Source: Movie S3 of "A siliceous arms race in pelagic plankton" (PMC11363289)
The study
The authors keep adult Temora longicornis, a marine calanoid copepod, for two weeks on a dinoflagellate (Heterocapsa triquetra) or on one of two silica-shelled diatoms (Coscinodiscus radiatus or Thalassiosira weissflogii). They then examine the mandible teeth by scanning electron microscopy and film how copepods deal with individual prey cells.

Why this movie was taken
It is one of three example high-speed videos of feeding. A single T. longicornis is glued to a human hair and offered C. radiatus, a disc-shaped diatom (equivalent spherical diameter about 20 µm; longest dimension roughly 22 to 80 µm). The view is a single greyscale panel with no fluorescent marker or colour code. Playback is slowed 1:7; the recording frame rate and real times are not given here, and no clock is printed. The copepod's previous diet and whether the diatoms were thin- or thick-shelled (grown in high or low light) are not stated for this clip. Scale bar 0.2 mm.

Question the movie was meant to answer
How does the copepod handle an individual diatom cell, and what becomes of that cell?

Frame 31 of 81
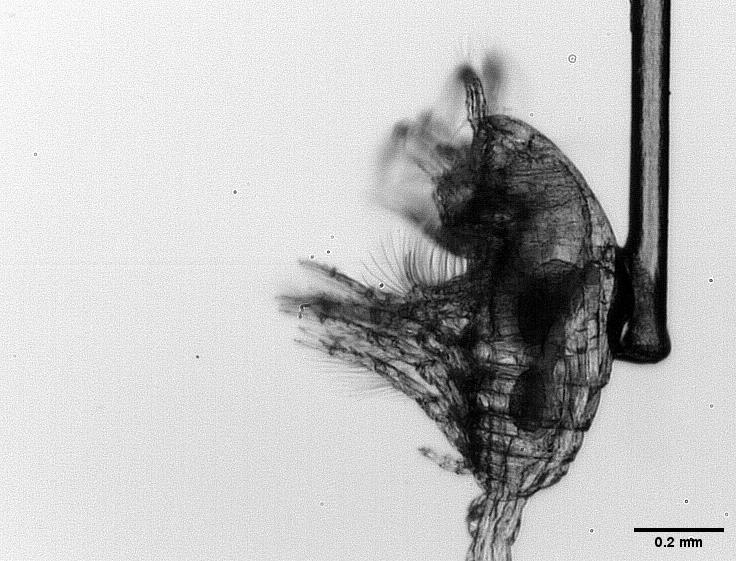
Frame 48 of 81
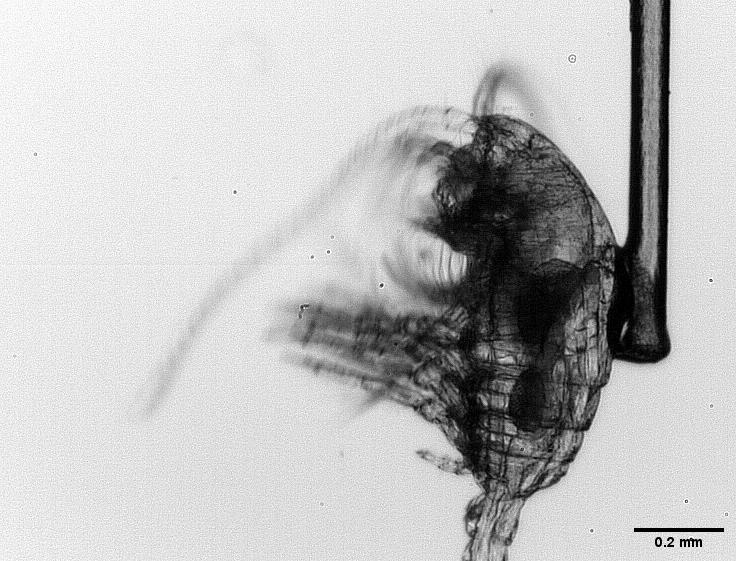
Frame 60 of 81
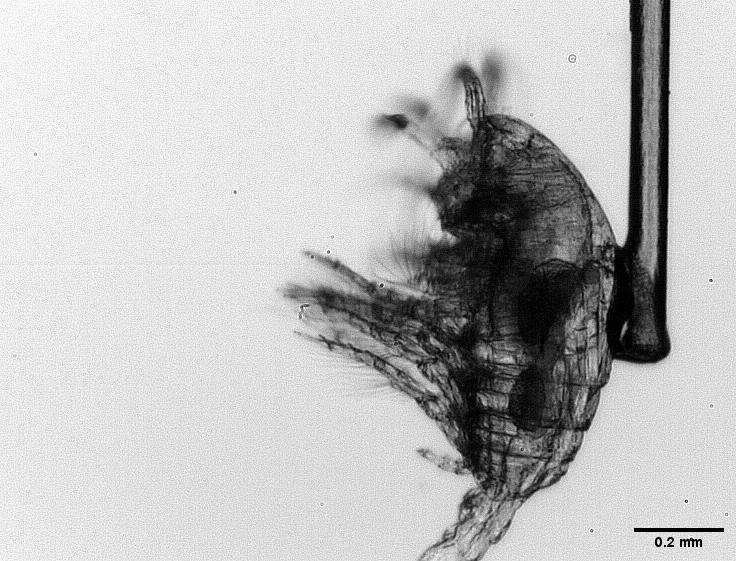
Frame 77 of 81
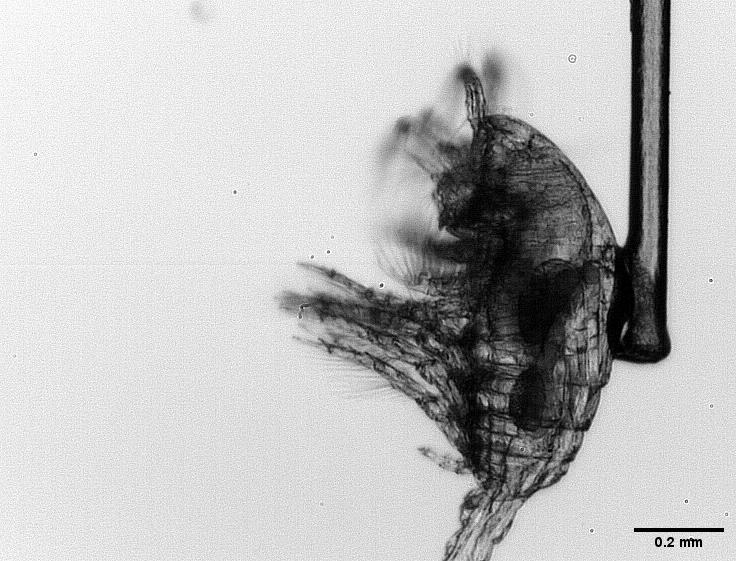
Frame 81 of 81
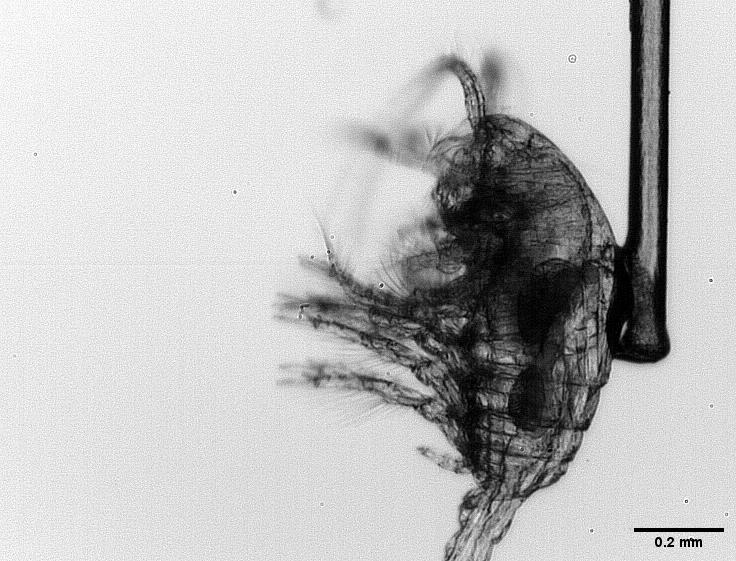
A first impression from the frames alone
One kick-like reaction switches the setal comb from a still screen to a limb moving with the beat, and the change outlasts the reaction. Seen: the comb base is almost motionless through frame 46, and the lowest dark band of the kymograph is flat. In frame 49 the setae are thrown open and splayed. From then on the base lifts repeatedly (clear around frames 60, 67, 74, 77), and the kymograph band stays broken to the end, long after the legs have settled. Known: calanoid maxillae can be held fairly still or flung and squeezed to draw in or clean off particles. Inference: the animal may have changed feeding or cleaning mode, not just been jolted. No cell is visible in the comb, so a change of limb posture after the kick is also possible.

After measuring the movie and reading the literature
Copepod's mouth comb starts beating after a kick
In one filmed copepod, a bristle comb behind the mouth that was almost still for 46 frames began lifting about once per mouthpart stroke after a single kick-like reaction; in a second clip the comb also turns on and off, not always with a kick, so this is probably ordinary food handling or cleaning.

The cause of this change is untested: the clip holds one switch in one animal, and no longer recording, cell-free trial or ventral view exists among these movies.

The change itself is there. For the first 46 frames of Movie S3 the base of the bristle comb behind the mouth, probably the maxilla, stays put while the other mouthparts beat in front of it. At frames 47-50 the antennule sweeps forward, the legs swing and the comb is thrown open. The base then lifts off the legs about once per beat for eight beats, to frame 77. The gap signal stays at 55-87 before and reaches 147-167 in most later beats. Leg base, body and mouth base move as much before as after, and sampled frames shift by less than half a pixel. The legs sit lower until about frame 58, so the six lifts from frame 60 on are the safest.

Movie S1, in which a dinoflagellate is eaten, shows that the comb can be turned on and off. It lifts at 21-27, 58-73 and 79-88, with one lone lift at 45, and is quiet in 1-18 and 89-121. The first bout begins just after the prey vanishes near the mouthparts. Over both clips 3 of 4 bouts follow a visible reaction. The bout at 79-88 does not, and an antennule reaction at 91-95 starts no bout. The comb is also mostly quiet in 28-57, soon after capture, which a simple 'lifting means handling' reading does not predict. Movie S2 cannot be scored.

The paper captions S3 as a rejection. A cell drifts to the head by frame 29 and a cell moves away from frame 53. A spot beside the head in 40-44 may link them, but it is barely above noise, and I could not follow it through 45-52. That the kick dislodged this cell is inferred. A second cell in the bristles is possible: one faint round spot in frame 48.

So the observation is confirmed and the interpretation partly supported. Reversible handling or cleaning fits best; spontaneous alternation and posture remain. Text, SI appendix and Fig. 1 do not discuss it. Earlier film of the same species describes cell-triggered handling ending in ingestion or rejection; what is left is the comb's timing in one animal.

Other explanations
1. Posture change: legs reset lower and expose motion (about 15%). For: legs reposition and stay lower through about 51-58. Against: leg-base motion is equal before and after, the base is seen lifting in 60-77, and comb-base texture changes as well as the gap.
2. Spontaneous alternation, coincident with the kick (about 17%). For: S1 bout 79-88 and lift 45 have no detected trigger; S1 reaction 91-95 starts no bout. Against: S3 onset lies within the reaction after 46 quiet frames, and 3 of 4 bouts follow a reaction.
3. Drift, focus or splice (under 3%): excluded as far as measured.
Variant of the main reading: a second cell held in the comb. For: a faint round spot about 12 px wide (about 27 µm at 90 px per 0.2 mm) at (423,254) in frame 48 and a dark patch in 52. Against: one frame, no track; overlapping setae could give both.

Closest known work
Nearest opened: PMC9006007 (keyword passages). Same: T. longicornis tethered to a hair, filmed at 100 fps; cells near or touching appendages are captured and adjusted, and handling ends in ingestion or rejection. Left as new: frame-by-frame record of one comb going from near-still to once-per-beat lifting at a reaction, and continuing for eight beats.
PMC3483301 (passages): nauplii; T. longicornis responds when prey touches setae; A. tonsa appendages change pattern during handling, with grooming-like movement in two cases. Differs: larvae and other limbs.
PMC6882890 (passages): periodic mouthpart motion; no switch seen in the passages.
PMC10571817 (passages): beat frequency, beat time, rejection; no comb-level result seen.
PMC3356345 (abstract opening only): two beating modes of Acartia feeding appendages.
From memory, not opened, a lead only: classic calanoid films (Koehl & Strickler; Price & Paffenhöfer) describing second maxillae moved to capture or reject particles.

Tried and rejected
Drift, focus and illumination as cause. General rise in limb motion: controls flat. Beat speed-up: not claimed, short window and inconsistent estimates. Following the cell through the kick: no reliable detection in 45-52. Scoring the comb in S2: unresolved. 'Every bout follows a reaction': refuted by S1 79-88. 'Every reaction starts a bout': refuted by S1 91-95.

